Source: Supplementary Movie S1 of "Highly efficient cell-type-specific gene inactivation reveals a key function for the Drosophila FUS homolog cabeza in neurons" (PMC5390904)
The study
The authors made null and conditional alleles of cabeza (caz), the Drosophila homolog of the human ALS/FTD gene FUS. They remove the gene from the whole body or from chosen cell types with FLP or Cre recombinase, and examine development, movement and life span.

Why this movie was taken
It is the wild-type control for a matching movie of caz2 null mutants, filmed around the time adult flies are due to leave the pupal case (eclosion). A single colour view shows a row of four pupal cases side by side on a dark background. No fluorescent marker is mentioned; the colours appear to be the natural colours of the animals and cases. A label in the frames reads "WT 10x speed": playback is ten times faster than real time. No clock or scale bar is visible in the frames supplied, and the frame interval, total duration and temperature during filming are not stated.

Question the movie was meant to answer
What do wild-type animals do at the end of the pupal stage, when does each one do it, and do the individuals in view differ?

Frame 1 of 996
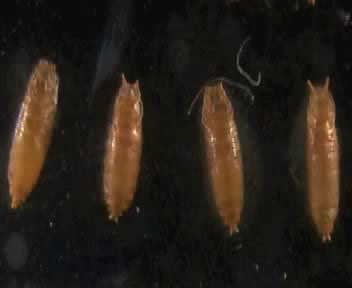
Each of these four *Drosophila* puparia, the tanned and hardened last larval cuticle, should house a pharate adult: a fly that has finished metamorphosis but has not yet emerged. The paired anterior spiracles mark the head end in at least three animals, and the tapered opposite end carries the posterior spiracles. From other work, declining ecdysone and the circadian clock gate eclosion, and ETH, eclosion hormone and CCAP help drive its motor program. The fly inflates the ptilinum, a sac on its forehead, to push open the operculum, then waves of body-wall contraction and leg movements carry it out. Eclosion therefore tests motor circuits, neuromuscular junctions and muscle together, which makes it a sensible place to look for effects of losing caz, the FUS homolog. These wild-type animals set the normal standard.

At the start, all four animals are still enclosed: no head or leg protrudes, and no operculum is visibly lifted. The case is paler and more see-through at the front of the first animal, perhaps because of its orientation or empty space inside. Dark wings and red eyes, the usual signs of a mature pharate adult, cannot be made out at this resolution, so I cannot stage the animals independently or predict which will emerge first. One still frame also cannot show whether any is already contracting inside.

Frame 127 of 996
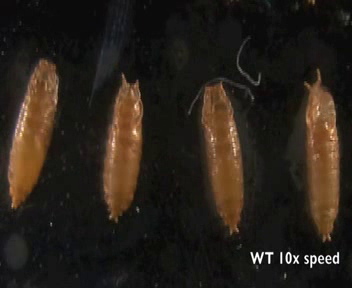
The fourth animal has begun eclosion: its operculum gives way while the other three stay sealed. Its anterior spiracles, still a symmetrical pair midway through the interval, then tilt together and are carried forward and to one side, as expected if the lid bearing them is hinging open. Behind them a smooth, pale, rounded surface swells into the gap and stays there, probably the inflated ptilinum with the front of the head. In other work, *Drosophila* opens the operculum by expanding the ptilinum with rhythmic contractions of thoracic muscles (PMC7225733), so the case splits along preformed weak seams.

The lid yields within several seconds of real time at ordinary video rates, then the front holds almost still, as if the opening is kept under pressure before the fly starts to move out. The rest of the case and its posterior spiracles stay put, so the force is probably internal, and the rear of the body shows no forward shift yet. The neighbours' stillness shows that these wild-type animals are not synchronised, even in the same surroundings.

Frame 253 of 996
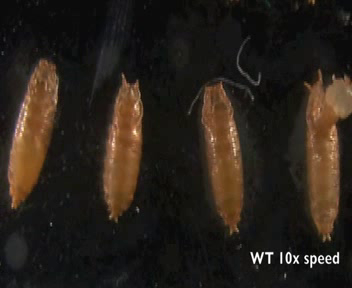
The fourth fly is now pumping its head out of the puparium, while the other three animals remain sealed. After a pause with the lid open, the head surges into the opening and then swings forward and back in a regular beat, about a dozen strokes spaced roughly three seconds of real time apart at ordinary video rates. The rear of the body, seen through the case wall, shifts in the same rhythm, so the whole body is probably being driven by waves of abdominal contraction. In other work, wild-type flies leave the case by coordinated, rhythmic peristalsis (PMC7225733). Most strokes give back much of what they gain, and tan tissue, probably the front of the thorax, gradually fills the gap behind the head. The spiracle-bearing flap and the rest of the case barely move, so the fly is working its way out past an opened flap rather than carrying a loose lid ahead of it.

My earlier reading of the pale part as ptilinum is less secure: its stable, sharply rounded outline suits a head with an unpigmented compound eye, if the strain is white-eyed, and the tan, pointed parts that travel with it end in a fine bristle, as antennae do. The thorax must still pass through, and most of the body remains inside.

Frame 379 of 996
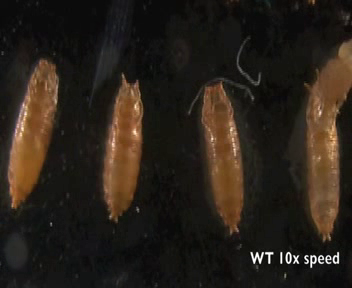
The fourth fly has now driven its thorax through the opening, probably the tightest passage because the thorax is broad and relatively stiff. The rhythmic strokes continue and come faster than while the head was emerging, roughly every two seconds of real time at ordinary video rates, with the body slipping partly back after each push. Small net gains add up: the tan thorax fills and bulges over the rim, then late in the interval slides out much faster, leaving the front of the case narrower and more translucent. That course fits a ratchet-like struggle against the rim that ends once the widest part has passed, though a stronger push could look the same.

The rear of the case also turns paler and greyer from the back forward, so the abdomen is probably moving forward and leaving empty cuticle behind. The puparium itself stays put, giving the body wall something to push against. The pale rounded part keeps its shape as it travels ahead of the thorax, which favours an unpigmented eye over an inflated ptilinum.

The abdomen is still at least partly inside, and the other three animals remain sealed.

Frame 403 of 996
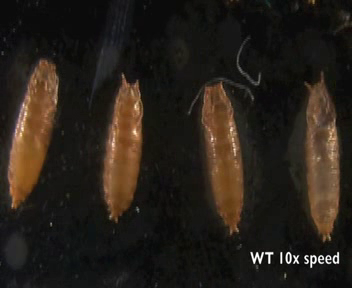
The fourth fly completes eclosion, drawing its abdomen out and leaving the puparium. The head and thorax move ahead first, then the long, pale abdomen slides through the opening. A slender leg reaches out beside the body, and the abdomen swings sideways off the rim just before the fly leaves view. This last stage takes far less time than passing the head and thorax did, supporting the idea that the stiff thorax was the bottleneck. The softer abdomen probably meets less resistance, and freed legs may add traction, though I cannot see what they grip.

The empty case is now greyish and see-through along its length, so much of its earlier tan tone came from the animal inside. The spiracle-bearing flap swings back toward the midline once the body no longer props it open, which supports a hinged, springy lid.

The other three remain sealed, so one wild-type fly has finished before its neighbours visibly begin.

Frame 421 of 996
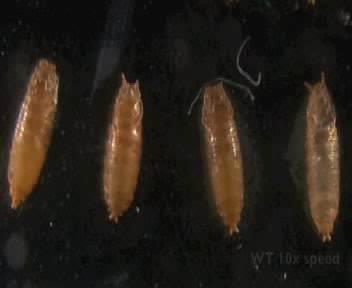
The three remaining wild-type animals stay enclosed, with no lifted operculum or protruding tissue. They do not visibly start as soon as their neighbour leaves, so its movements did not set off an immediate response. This is weak evidence, because the interval is probably only several seconds of real time at ordinary video rates. Each animal probably waits for its own hormonal and neural release, though quiet contractions inside the case would not be resolved here.

The fourth puparium is now passive cuticle: its walls keep their shape, and its spiracle-bearing flap stays slightly splayed without closing further. The quick part of the lid's recoil was therefore over soon after the fly left, though slower settling cannot be excluded over so short a time. The faint bands and darker patches still inside may be the shed pupal cuticle, which flies generally leave lining the case, along with meconium or folds in the wall. The fly itself does not come back into view, so wing expansion and tanning cannot be followed.

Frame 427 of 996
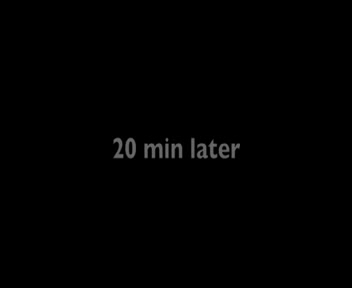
The animals are out of view here: a title card skips 20 minutes, so nothing they do in that time can be followed. When last seen, the first three were still sealed. At ordinary video rates, the fourth fly's whole visible eclosion took only about two minutes of real time. The gap is therefore long enough for another fly to open its case and leave entirely unseen.

If the three are still enclosed when filming resumes, the first fly will have led its neighbours by at least 20 minutes, several times the length of the act itself. That would suggest that the wild-type animals differ mainly in when the program is released, through small differences in developmental age or in ecdysone decline and ETH release, more than in how fast they carry it out. That is a prediction, as this frame cannot test it.

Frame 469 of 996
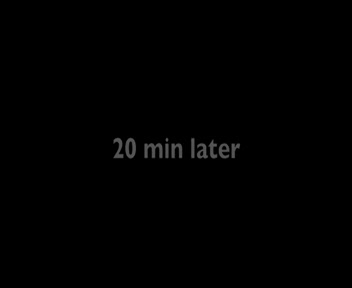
No animal is visible in this interval, because the title card marking the 20-minute jump stays up throughout, so it adds no evidence about the three flies last seen sealed. The frames spent on the card also cannot be counted as developmental time.

Out of view, the enclosed flies are probably still pharate adults moving toward their own release. In other work on *Drosophila*, ETH from the Inka cells and eclosion hormone from brain neurons act on CCAP neurons, and the motor program follows after a delay of tens of minutes. A 20-minute lag between neighbours could therefore arise from modest differences in when that cascade starts.

My earlier prediction needs tightening: sealed cases after the gap would show that start times differ, but whether the flies also differ in pace can be judged only by watching a second one emerge.

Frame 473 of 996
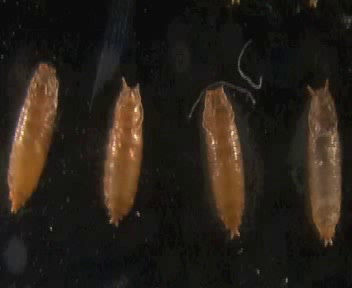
The three remaining wild-type animals are still inside their puparia 20 minutes after their neighbour left. Their cases stay tan and filled through the middle and rear, unlike the grey, see-through shell of the fourth, and none shows a lifted operculum or protruding head. The wait already exceeds the fourth fly's roughly two-minute exit about tenfold, so these flies clearly differ in start time. They probably differ in developmental age or in when the ETH and eclosion hormone cascade begins, though one still view cannot show whether any has entered its pre-eclosion contractions.

The long wait also makes it less likely that the first emergence mechanically triggered the others. It is not a sign of failure: a healthy wild-type fly may simply start later, so an enclosed caz mutant would need longer observation before being called unable to emerge.

The empty case's lid has settled back during the gap, so its spiracles again stand almost as a symmetrical pair; an upright pair alone therefore does not prove that a case is still occupied. The front of the first case remains paler and streaked, but the tissue behind it shows that this animal has not left.

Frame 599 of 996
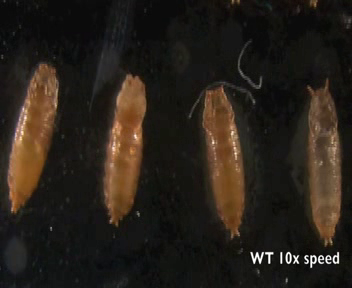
The second fly now begins eclosion, more than 20 minutes after the fourth fly finished, which confirms that wild-type neighbours start at different times. It shows no clear change at first. Then the front of its case lifts forward in one quick step and pale tissue moves in behind it, the opening of the lid. A pause follows, and after it the front starts to swell and subside rhythmically, about every three seconds of real time at ordinary video rates, until a broad, pale, rounded mass with two blunt tips stands wider than the rim behind it. This is probably the head, perhaps with an inflated ptilinum. In other work the ptilinum is expanded by rhythmic thoracic muscle contraction, and peristalsis then carries the fly out (PMC7225733). The narrowing behind the head suggests that the rim is gripping the body, with tan tissue, probably the thorax, still to pass.

The fourth fly followed the same order of lid, pause and pumping over a similar time, so onset seems more variable than this opening step. The lid does not swing visibly to one side this time, perhaps because this animal lies at a different angle. The rear stays filled, so most of the body is still inside. The first and third animals remain enclosed.

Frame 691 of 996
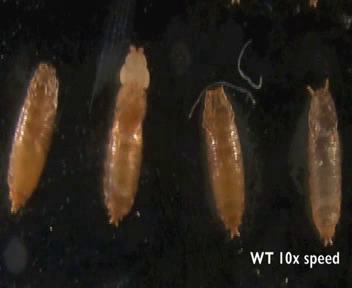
The second fly now pumps its head clear of the puparium and drives its thorax into the opening. The head thrusts forward and falls partly back roughly every three seconds of real time at ordinary video rates, about a dozen strokes, and the rear of the body moves in a matching rhythm. Net progress is small for most of the interval, then quickens toward the end. That again fits resistance giving way once pressure builds, though stronger abdominal pumping could do the same. The narrowing behind the head stays with the case while tan thorax moves up past it, supporting the idea that it marks the rim.

Two smooth, pale bulges flank the back of the head, as paired compound eyes without pigment would, which strengthens the white-eyed reading. The front of the head changes shape with the strokes, lobed in some and domed in others, as a ptilinum filling and emptying with hemolymph might. The small paired tips ahead of it travel with the head and are probably antennae.

The rear of the case becomes greyer, so the abdomen is probably shifting forward. The first and third animals remain enclosed. This fly repeats the fourth's head-then-thorax sequence and its pumping rhythm.

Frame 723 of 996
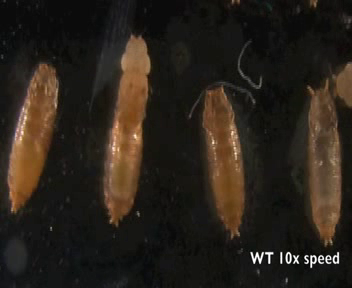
The second fly keeps working its thorax out of the puparium in a rapid series of pushes and slips. Its head repeatedly thrusts forward and falls part of the way back, now at shorter intervals, roughly two seconds of real time or less at ordinary video rates, and one larger surge exposes more tan thorax behind the neck. The rear of the body shifts back and forth at the same time, so abdominal contraction probably alternates with relaxation, the body losing some ground until the rim grips it again. The quickening as the thorax passes matches what the fourth fly did. The head stays broadly lobed, and the rear of the case looks paler, so the abdomen is probably following.

A pale, rounded, free-moving body with slender projections, probably an adult fly with its legs, arrives abruptly beside the fourth puparium and then stays almost still. It could be the fly that left that case, but another could have come from outside the view. If it is the same animal, it can walk more than 20 minutes after eclosion; its wings and tanning cannot be judged. The first and third animals remain sealed, so its arrival prompts no visible response.

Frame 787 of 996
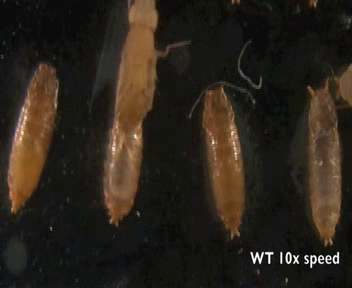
The second fly gets its thorax past the bottleneck, frees a leg and starts to draw out its abdomen. It still advances by pumping, at about the fastest beat this film can resolve, and several strokes are large: the body shortens and the region behind the head broadens as the fly drops back, then it stretches out long and narrow and gains ground. The biggest such drop comes just before the fastest surge, as if the fly braces against the case before thrusting, though the muscles at work cannot be seen. The body also sways slightly from side to side, which may help work it loose. Jointed legs reach out only at that last surge, too late to explain the earlier progress, so abdominal pumping probably drove most of it. The rear of the case turns grey as the abdomen moves forward, leaving a thin pale strand inside that may be shed pupal cuticle.

The paired tips travel with the head far from the case and carry fine bristles, which favours antennae over lid spiracles. The front of the head rounds over and hides them in some strokes, then they reappear, as a pulsing ptilinum or a tilt of the head would do.

The abdomen's tip still seems to be inside. The first and third animals stay sealed.

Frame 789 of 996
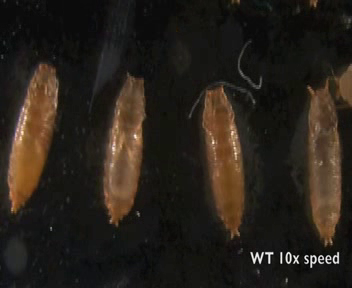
The second fly has left its puparium, completing eclosion. Its abdomen fills the front of the case in one view and is gone in the next, less than a second of real time at ordinary video rates. The rest of the scene runs on without a jump, so a cut is not needed to explain it: the soft abdomen probably slips free quickly once the thorax is through, as the fourth fly's did in its last second or two.

The first animal's front brightens in the same step, but only because the departing fly had been shading it; it returns to its earlier look, so this is no sign that the first animal has moved. It remains enclosed.

The empty front wall is greyish and narrower than when the body filled it, probably because it springs back. Its pointed front corners, where the anterior spiracles sit, stay on the case, so the paired tips that left with the head were antennae. The pale strand stays behind, which favours shed pupal cuticle. The third animal stays sealed.

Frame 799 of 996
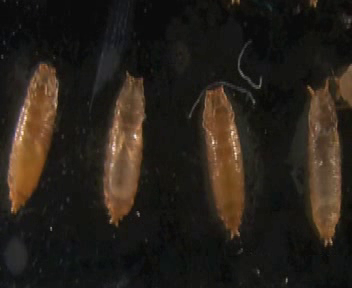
The two unemerged wild-type flies, the first and third, stay sealed just after their neighbour has left: their cases remain tan and filled, with no lifted operculum and no protruding tissue. As after the first emergence, a neighbour's exit prompts no immediate response, but only a few seconds of real time pass at ordinary video rates, so this adds little to the case for independent release of each animal's program. The streaked front of the first animal is steady and looks as it did before the second fly stretched past it, so nothing suggests that this animal has begun to push forward.

The second case keeps its shape, so any quick recoil of its front wall is already over, and the pale strand stays inside as passive material. The probable adult beside the fourth case remains still.

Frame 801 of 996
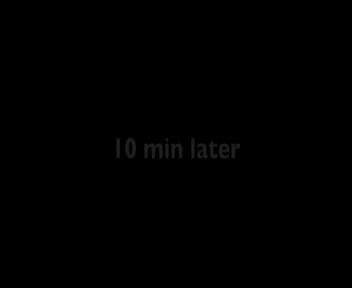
The animals are out of view: a title card skips another 10 minutes, leaving the first and third flies last seen sealed. The two visible emergences each took only a few minutes of real time at ordinary video rates, so either remaining fly could open its case and leave unseen here.

If both are still enclosed afterwards, they will trail the second fly by at least 10 minutes and the fourth by more than 30. In other work, *Drosophila* under light-dark cycles emerge within a daily gate several hours wide, so such a spread would be ordinary wild-type variation, probably reflecting developmental age and when each fly's ETH cascade begins.

The order so far is also informative: the fourth fly left, then the second, while the third between them stayed sealed. That is not what a disturbance spreading from neighbour to neighbour would produce, although two emergences are too few to exclude one.

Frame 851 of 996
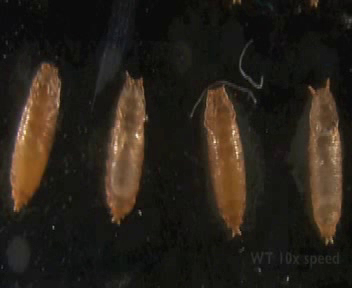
The first and third flies are still enclosed 10 minutes after the second emerged, so they trail it by at least that long and the fourth fly by more than 30 minutes. Both cases stay tan and filled to the rear, with no lifted operculum or protruding head, while the two vacated cases remain grey and see-through. Start times among these wild-type animals therefore spread over many times the few minutes that emergence itself takes, probably through differences in developmental age and in when each ETH cascade begins. Sealed cases alone cannot show whether these two are close to release, younger or unable to emerge.

The first animal's streaked front has looked much the same throughout and has not opened during the wait, so it is probably how this case looks at this angle rather than a step toward eclosion.

The probable adult beside the fourth case has gone. It probably walked off during the gap, though its departure was not filmed.

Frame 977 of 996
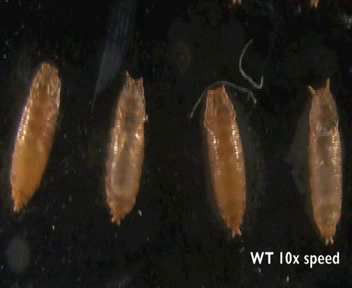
The first and third flies remain enclosed, with no lifted operculum, swelling head or steady forward movement of tissue. The restored speed label puts this stretch at roughly 40 to 50 seconds of real time at ordinary video rates. Over stretches of the same length, the fourth and second flies each went from a sealed case to a bulging front, so these two have not visibly reached that rapid opening step. Weak abdominal contractions could still be going on unseen inside the opaque cases.

The two vacated cases are unchanged, as expected of passive cuticle. With the film nearly over, two of four wild-type animals have been seen to emerge, at least 20 minutes apart, and two have not. The sequence looks similar in both, while its start varies widely, probably with developmental age and hormone release. Failure to emerge during this film would therefore not, by itself, distinguish a caz mutant from a late wild-type fly.

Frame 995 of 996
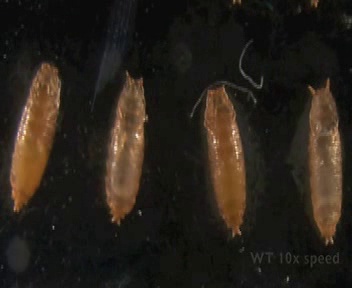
The first and third wild-type flies are still enclosed as filming ends. Their cases stay tan and filled to the rear, no operculum lifts and no tissue moves forward, while the two vacated cases keep their shape as passive cuticle. This last stretch is only several seconds of real time at ordinary video rates, so it adds little beyond showing that neither fly began at the very end.

For these two animals the film gives only a minimum wait, more than 30 minutes after the fourth fly left, and their eventual success is unknown. The two that emerged used the same sequence of head, slow thorax and quick abdomen within a few minutes. These wild-type animals therefore differ mainly in start time, probably through developmental age and the timing of ETH release. In the caz mutants, a fly that opens its case but stalls would point to a motor defect more clearly than one that simply stays sealed.

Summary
Eclosion turns a hormonally timed decision into a rhythmic motor act. In *Drosophila* generally, falling ecdysone, ETH and eclosion hormone release a program in which thoracic muscle contractions expand the ptilinum to open the operculum, and rhythmic peristalsis then carries the fly out (PMC7225733). The molecules and individual muscles were not resolved here, but the body's rhythmic pumping was.

All four wild-type animals began enclosed. The fourth opened its lid at about frames 77–91, paused, then pumped its head out from about 153, passed its thorax by about 379 and left just before 403, about two minutes of real time at ordinary video rates. After a stated 20-minute gap, the second lifted its lid at about 521, paused, pumped from about 571, cleared its head by 691 and had left by 789. Both advanced by repeated forward strokes with partial slips back, roughly every three seconds at first and faster as the thorax passed. After a further 10-minute gap, the first and third were still sealed at frame 995. The vacated cases stayed behind as translucent cuticle.

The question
The movie answers this partly. Wild-type flies open the case, pause, pump out the head, work the thorax through and then withdraw the abdomen quickly (frames 77–403 and 521–789). The fourth emerged first, and the second started more than 20 minutes later. The first and third had not emerged more than 30 minutes after the fourth left (frames 473, 851 and 995), so their times are only minimum waits. Individuals clearly differ in start time, while the two that emerged used a similar sequence, rhythm and pace. Exact durations depend on the playback rate, and the outcome for the other two is unknown. In the matching caz2 movie, two flies are already partly out but do not finish, and at least one still makes rhythmic movements; the failure there may lie in force or coordination rather than in starting.

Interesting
1. Both flies made many strokes for little net gain while the thorax was in the opening, then slid out fast. The rim may be the main mechanical load, so weak muscles or poor coordination could stall a fly there. The pattern is clear, but its cause is not. Measuring displacement per stroke at higher resolution, or widening the opening, would test this.

2. Both heads thrust forward and slipped back in a regular beat, with the rear of the body moving in step (frames 163–379 and 571–787), and the beat quickened as the thorax passed. This probably reflects alternating contraction and relaxation, with the rim acting as a ratchet. I have good confidence in the rhythm, less in its exact rate, because sampling may hide faster beats. Imaging calcium in motor neurons or muscle, with the case wall windowed, would show whether slips match pauses in drive.

3. Both heads looked pale, without visible red eyes, and so did those in the caz2 movie, so both strains may be white-eyed. I have moderate confidence. Because *white* mutations can affect behaviour, genotype matching matters; close-up images, genotyping and eclosion timing in *white*-matched controls and mutants would settle it.

